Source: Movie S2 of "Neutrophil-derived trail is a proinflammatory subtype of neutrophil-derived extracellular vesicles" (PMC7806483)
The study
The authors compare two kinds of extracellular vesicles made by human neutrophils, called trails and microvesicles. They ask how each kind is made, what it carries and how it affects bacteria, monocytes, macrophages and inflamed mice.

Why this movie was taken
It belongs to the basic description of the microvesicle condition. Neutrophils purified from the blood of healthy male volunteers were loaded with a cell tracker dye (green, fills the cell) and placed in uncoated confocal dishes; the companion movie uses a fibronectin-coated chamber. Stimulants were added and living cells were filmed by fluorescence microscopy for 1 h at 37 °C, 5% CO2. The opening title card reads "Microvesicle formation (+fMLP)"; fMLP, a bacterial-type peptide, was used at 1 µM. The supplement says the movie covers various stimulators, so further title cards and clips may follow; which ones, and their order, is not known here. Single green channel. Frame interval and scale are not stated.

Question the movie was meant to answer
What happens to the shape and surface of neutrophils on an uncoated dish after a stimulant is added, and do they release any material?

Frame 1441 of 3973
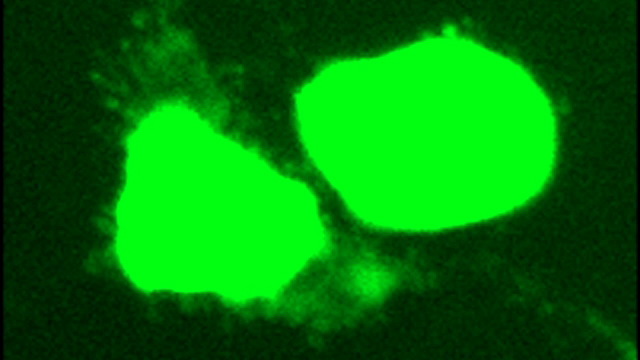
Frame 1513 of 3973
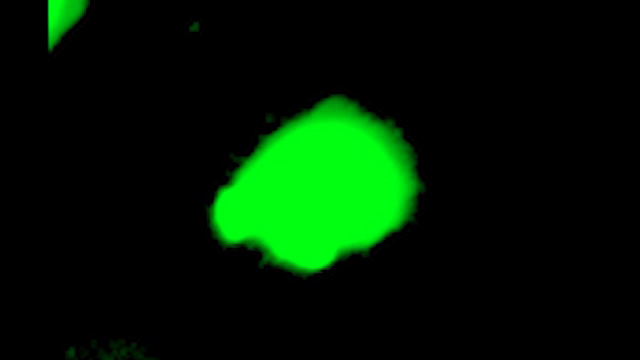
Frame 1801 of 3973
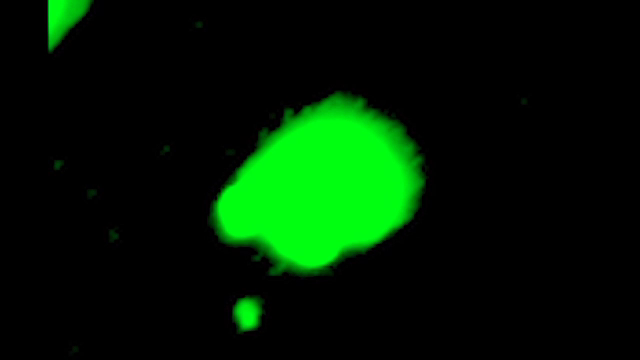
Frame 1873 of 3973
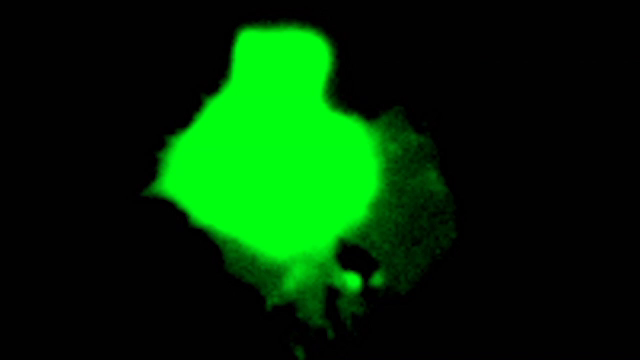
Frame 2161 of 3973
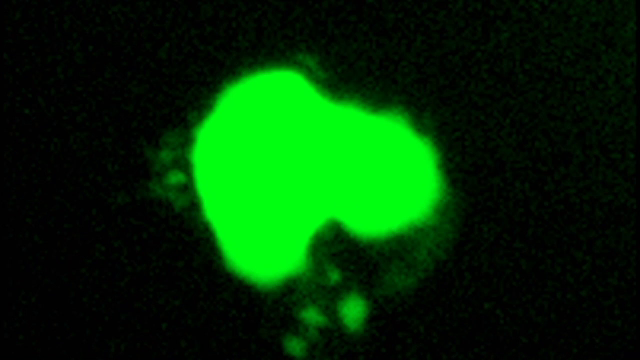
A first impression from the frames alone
Thick cytoplasm refills the old lamella footprint, while beaded lamella is abandoned. Seen: late bulges repeatedly occupy places where a dim, continuous sheet already lay (S100B side and lower sheets, IL-4 sheet, L-NAME flank and inter-cell sheets, TGFβ upper sheet). Where the sheet had become beads, as on one HMGB1 flank, the body pulled in instead. Inference: the lamella may act as a preformed, still-sealed membrane pocket that is reinflated when cortical pressure rises, so its integrity would decide between recovery of membrane and loss as fragments. This would differ from making a new pseudopod. Focus drift or a rounded body overhanging the sheet could imitate it.

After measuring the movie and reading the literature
Shifting white blood cells stay inside old footprint
In 13 of 13 measured bulges in six film clips, the thick body of a neutrophil on an uncoated dish moved only over dish its own thin sheet already covered, but the film does not show that the sheet is a sealed pocket being reinflated or that beading decides where the body goes.

Tests that would settle this (unsaturated z-stacks, membrane and actin markers, contractility drugs) cannot be run on this movie, and the tests of the beading rule came out unclear or against it.

On an uncoated dish, the neutrophils are thick saturated bodies beside a dim sheet. The first reader saw bodies bulge onto the sheet and proposed that intact sheet is a sealed pocket that is reinflated, while beaded sheet is abandoned.

The movement itself is real. In six clips, 13 of 13 bulges lie wholly within the early footprint beyond 12 px, and the outline grows by 0-1.1%. Beyond the halo, bodies entered thousands of sheet pixels and only 24 bare ones. The same code finds bare-dish crossing where it happens: 19 of 20 events in eight clips of the fibronectin movie (seen). The cell-level link to sheet width is weaker, above a rotation null in 4 of 12, and a whole-body shift accounts for it in IL-4 and S100B but not in LPS.

The meaning is probably ordinary. A body that stays within an outline that is not growing must cover its own sheet. In S100B a knob shrinks, then two lobes grow, and body area returns to its start after a dip. IL-4 looks like a round body shifting. Loss balances or exceeds gain in four of six clips; IL-4 is slightly and HMGB1 clearly the other way. The cause of the shift is not tested.

Reinflation predicts that sheet ahead thickens. At 24-36 px it did not brighten on three of four fronts, and by at most 9% on the fourth; nearer, it does brighten, but halo would do that. With one saturated plane, filling and overhang cannot be separated.

The beading rule is not supported. Nine of 13 bulges lie on smoother sheet and four on rougher, within chance. Interior texture predicts body gain in LPS and L-NAME, is mixed in TGFb and S100B, absent in IL-4 and reversed in HMGB1. In HMGB1 the sheet thins and roughens before the main withdrawal; on the S100B left flank the roughening follows it.

The paper reports blebbing and bleb detachment only. The nearest paper opened, PMC6391022, already shows cytoplasm redistributed into blebs at constant volume. What is left is a descriptive detail: on this dish, 13 of 13 neutrophil bulges stayed over existing sheet.

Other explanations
1. Rounded body overhanging or rolling over an unchanged sheet (about 35%, a version of the best explanation). For: sheet well ahead is little changed or dimmer, IL-4 moves as a round whole. Against: S100B forms a new lobe with a cleft. Cannot be decided: saturated body, single plane.
2. Sealed lamella reinflated by pressure (about 10%). For: lobed S100B and L-NAME flank bulges, modest brightening within 24 px of the front; the S100B edge stops near the rim (78 v about 90 px), but the clip ends. Against: in 3 of 4 fronts sheet at 24-36 px never brightens, the fourth by at most 9%; 4 of 13 bulges are on rougher sheet. No pressure or membrane readout.
3. Beading causes abandonment (about 8%). For: order in HMGB1, LPS and L-NAME terciles, 9 of 13 bulges on smoother sheet. Against: opposite order in S100B left, IL-4 and HMGB1 terciles, 4 of 13 bulges. Withdrawal leaving fibres and beads fits S100B.
4. Focus, bleaching or gain as sole cause (about 8%). For: background rises to 20-40 counts in several clips and sheets dim. S100B edge blur varies 19.0 to 23.5 and back to 19.1. Against: S100B background stays 0-1 and its gain is one-sided.
5. Stage drift (about 3%). Against: sheet features and beads keep position.

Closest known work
PMC6391022 (opened by passages; nearest): zebrafish germ-cell blebs fill by cytoplasm inflow with no change in total cell volume. Same: material is redistributed within the cell. Differs: new blebs in vivo with volume measured. What is left as new: only the description that, on uncoated dishes, neutrophil bulges stay over already spread sheet (13 of 13).
PMC3989058 (opened by passages): review; blebs on low-adhesion and lamellipodia on high-adhesion substrates, both can coexist. Differs: no re-entry into old lamella.
PMC6471475 (opened by passages): surface wrinkles as neutrophil membrane reservoir. Differs: wrinkles, not a spread sheet.
PMC4632591 and PMC2808253 (not opened, abstracts): bleb retraction model; T-cell lamellipodium to bleb switch. Seven... searches in checks returned no lamella reinflation in neutrophils.

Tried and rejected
Overlap within about 14 px of the body rejected (halo counts as sheet). First smooth/rough test rejected because the sheet rim reads as rough; replaced by interior terciles and per-bulge ranks. TGFb left-cell angular result rejected (bad split). Brightening near the front rejected as proof of inflation (halo). S1 clips were cut by frame difference only and include busy fields and possibly new cells entering; crossing of bare dish was checked by eye in four S1 clips, clearly in the first and in the one from frame 3312. S1 is a positive control, not a matched experiment: coating, chamber and migration all differ. Two S1 clips gave no countable gain. No frame interval is known for these clips, so no speeds.

